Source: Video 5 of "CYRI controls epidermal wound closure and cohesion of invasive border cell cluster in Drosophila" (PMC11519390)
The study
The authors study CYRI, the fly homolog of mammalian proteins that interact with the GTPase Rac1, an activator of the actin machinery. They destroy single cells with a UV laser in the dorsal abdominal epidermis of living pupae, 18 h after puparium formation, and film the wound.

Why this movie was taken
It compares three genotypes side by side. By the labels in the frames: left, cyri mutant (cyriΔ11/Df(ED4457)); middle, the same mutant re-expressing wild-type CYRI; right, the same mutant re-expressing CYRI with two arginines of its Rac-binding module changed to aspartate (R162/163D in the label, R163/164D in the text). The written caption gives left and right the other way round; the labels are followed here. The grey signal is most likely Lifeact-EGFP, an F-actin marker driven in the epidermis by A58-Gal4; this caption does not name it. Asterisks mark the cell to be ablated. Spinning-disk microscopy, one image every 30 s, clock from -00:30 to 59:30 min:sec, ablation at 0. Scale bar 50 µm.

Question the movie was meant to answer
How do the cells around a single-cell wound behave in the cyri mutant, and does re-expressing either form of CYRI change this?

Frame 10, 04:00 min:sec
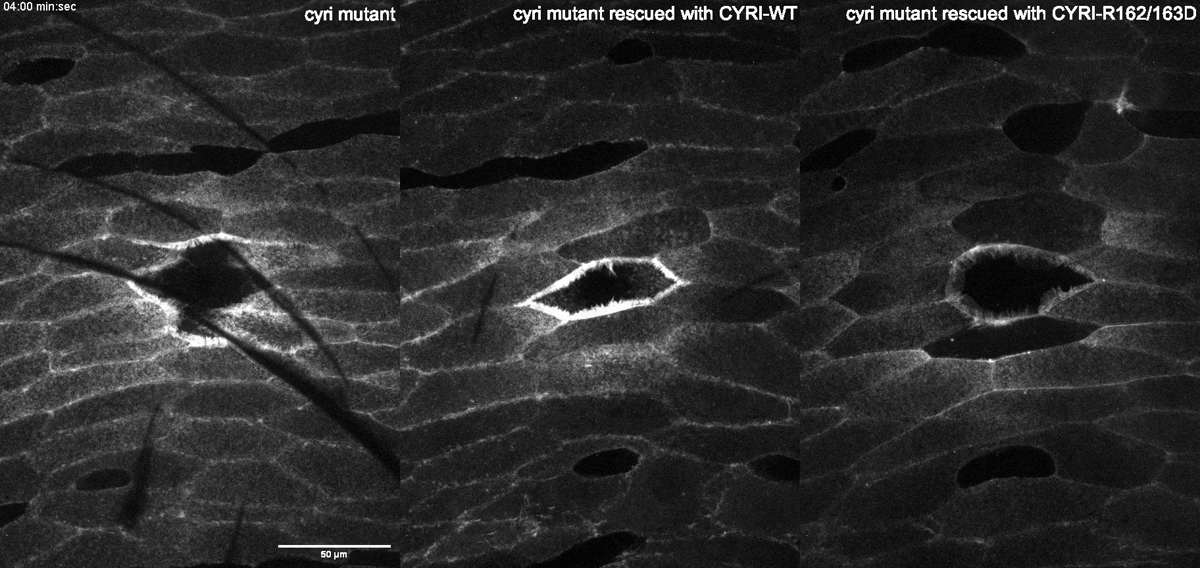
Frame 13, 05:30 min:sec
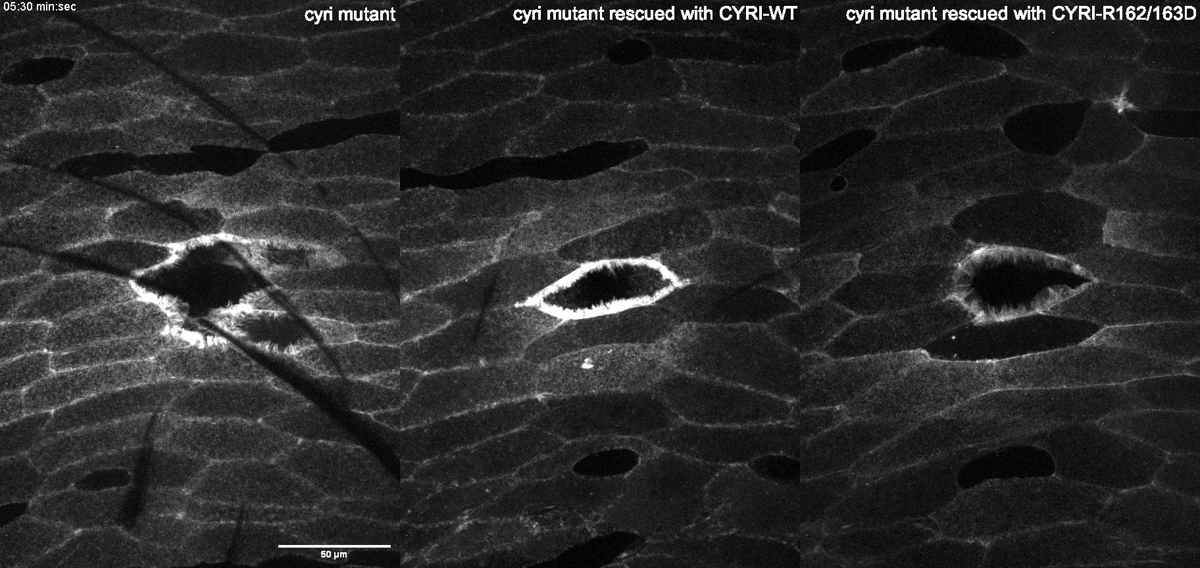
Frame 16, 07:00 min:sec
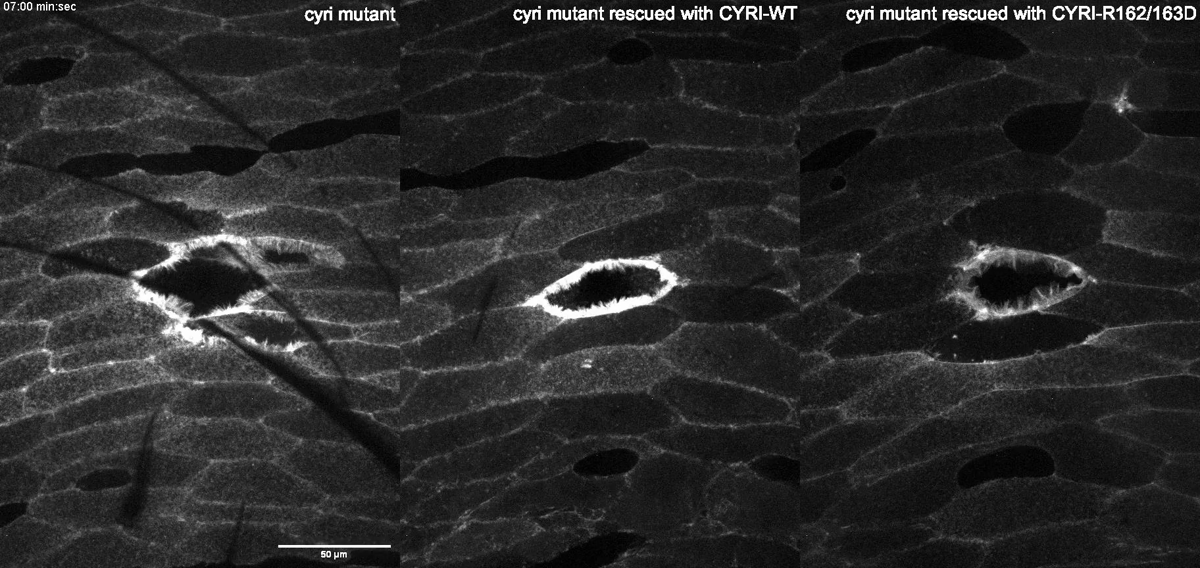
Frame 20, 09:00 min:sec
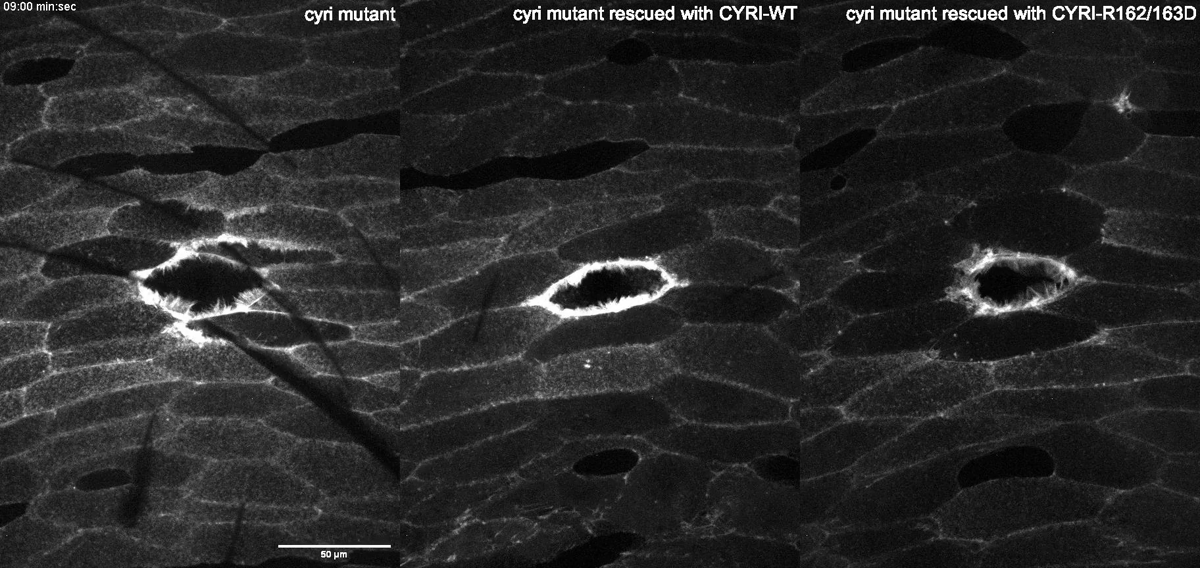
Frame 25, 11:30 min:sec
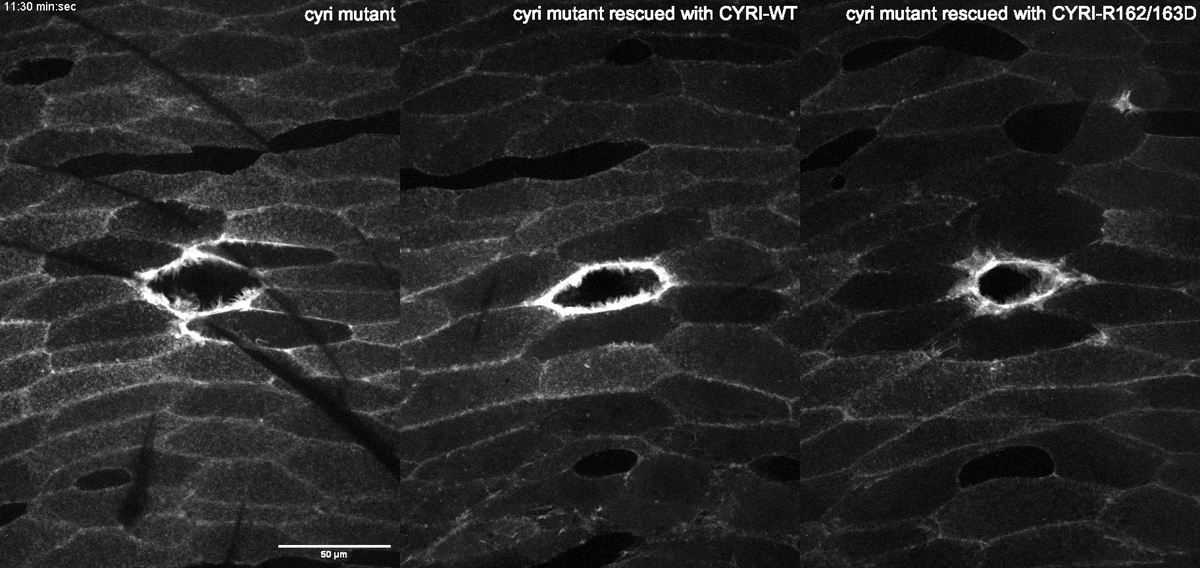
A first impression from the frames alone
Intact mutant flanking cells clear actin as a dark pocket ringed by teeth, imitating a second wound. Seen: the lower flanking cell develops a dark centre by about 05:30, enclosed by inward-pointing teeth. By 09:00 the teeth are gone and the cell is evenly dark inside smooth borders. The upper flanking cell shows a dark slot with a comb along its far border that later fades. In the two rescues, first-row cells darken without such a clear ring of teeth. Inference: this could be a clearance front moving from the cell centre outward with a spiky actin margin, or neighbours briefly extending lamellipodia under or over a depleted cell. A toothed travelling margin inside a living cell would fit an excitable Rac-actin front that persists longer without CYRI, but mild laser damage to these cells is equally possible.

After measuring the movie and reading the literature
Combed dark pockets in cells beside a wound
In one fly skin wound lacking the actin brake CYRI, two neighbouring cells went dark from the middle outwards while a temporary comb of actin lined their edges; who makes the comb is untested, and it was absent from two other mutant wounds.

What cannot be settled comes first. Every cell here carries Lifeact, so nobody can say which cell owns the teeth, and no dye tells whether the flanking cells were damaged. The full pattern is present around 2 cells in 1 of 3 cyri-mutant Lifeact wounds; it is absent from both mutant wounds of Video 4 and from both rescues here.

The sight itself is real. When a cell is destroyed, its neighbours normally throw actin sheets into the gap. In this wound two neighbours that stay in place look briefly like wounds themselves: a dark pocket opens inside each, fringed with teeth, and within minutes the whole cell is dark. The pocket centre goes 53, 83, 31 in the lower cell and 45, 100, 26 in the upper. Tooth contrast along the far border rises about 2.3-fold and 1.8-fold and falls back by frames 25-30; the upper border rises again after frame 41. Distant tissue is steady and no frames repeat.

The dark area does not simply expand. It jumps within about a minute, stalls or shrinks while the comb grows (1453 to 1340 px; 490 to 342), and then fills the cell. In the upper cell the comb enters the slot and withdraws; in the lower cell the centre barely refills, so this sequence rests on one cell.

The likeliest reading joins two ordinary events. First-row cells dim in other wounds too, including the wild-type rescue and Video 4 mutants, though not all of them brighten first. Cells behind the front also make protrusions: one rescue cell acquires an inward comb on its far border at about 20-30 min, and the same laboratory reported delayed lamellipodia several rows back. Against a purely second-row origin, the bright border band also widens outward and the lower cell has teeth on its wound side.

Damage is a serious rival. By eye this wound spread past the starred cell within two minutes, and cells torn by pulsed lasers can survive.

A role for CYRI is only a hint: combs at 5-8 min in one mutant wound against 20-30 min in one rescue, and an uncommented mutant still in Fig. S3D that its control lacks. Fig. 4 remained unopened because the call budget ran out; its movie was viewed. Mosaic Lifeact, a membrane marker and counts over the authors' existing wounds would decide it.

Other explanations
1. Mild laser damage with repair in the flanking cells (about 25% as main cause). For: by eye, darkness spread beyond the starred cell at frames 3-6; cells around pulsed-laser wounds can have membrane tears and survive. Against: darkening comes 4-6 min after the pulse, after a rise; first-row cells of other wounds dim too; outlines persist to the end. Needed test: viability dye. Cannot be run.

2. Outward Rac-actin front in the flanking cell (about 12%). For: centre-out clearing with a spiky margin. Against: dark area stalls or shrinks during tooth growth (lower 1453 to 1340, upper 490 to 342); 0 of 2 V4 mutant wounds. Needed test: Rac sensor in this setting; V6 shows no such pocket (1 cyri RNAi wound, by eye).

3. CYRI loss brings second-row protrusions forward or enlarges them (about 8%). For: 5-8 min in one mutant wound against about 20-30 min in one rescue wound; Fig. S3D still. Against: 0 of 2 V4 mutant wounds; wound extent unmatched; the mutant's own upper border also has a late rise at about 20-30 min.

4. Optical artefact (under 5%). Against: steady far tissue, coherent tooth motion.

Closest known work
Nearest: PMC9076686 (opened in passages), Lehne et al. 2022, same laboratory and wound model: front-row lamellipodia peaking at 5-10 min, and delayed induced lamellipodia in cells several rows back. Left as new: combs around a dark, actin-cleared flanking cell, in one wound; the passages read do not describe it.

PMC8476025 (opened in passages): cells around pulsed-laser wounds in the pupal notum suffer membrane damage and many survive. Differs: no actin comb in the passages read.

PMC11519390 (source, opened in passages): Fig. S3D has a similar uncommented still.

Abstracts only: PMC7810754, PMC10173786, PMC3314956, PMC10918254: neighbour lamellipodia in extrusion, lamellipodia at junctions, larval epithelial lamellipodia, wound-related excitability in Xenopus.

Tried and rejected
Bleaching, global focus change, repeated frames: rejected. First-row darkening specific to the mutant: rejected. Rescues without teeth: rejected for the wild-type rescue, 1 cell measured; the R162/163D rescue has spiky actin at cell corners by eye, not measured. Full pocket in V4 mutants: looked for, not found, 0 of 2; a small toothed sliver beside the cyri-delta-2 wound is a different, wound-edge structure by eye. V6 and V7: no pocket; flanking signal looks retained by eye, unmeasured, different animals. Could not be run: tooth ownership, viability, matched counts of pockets.

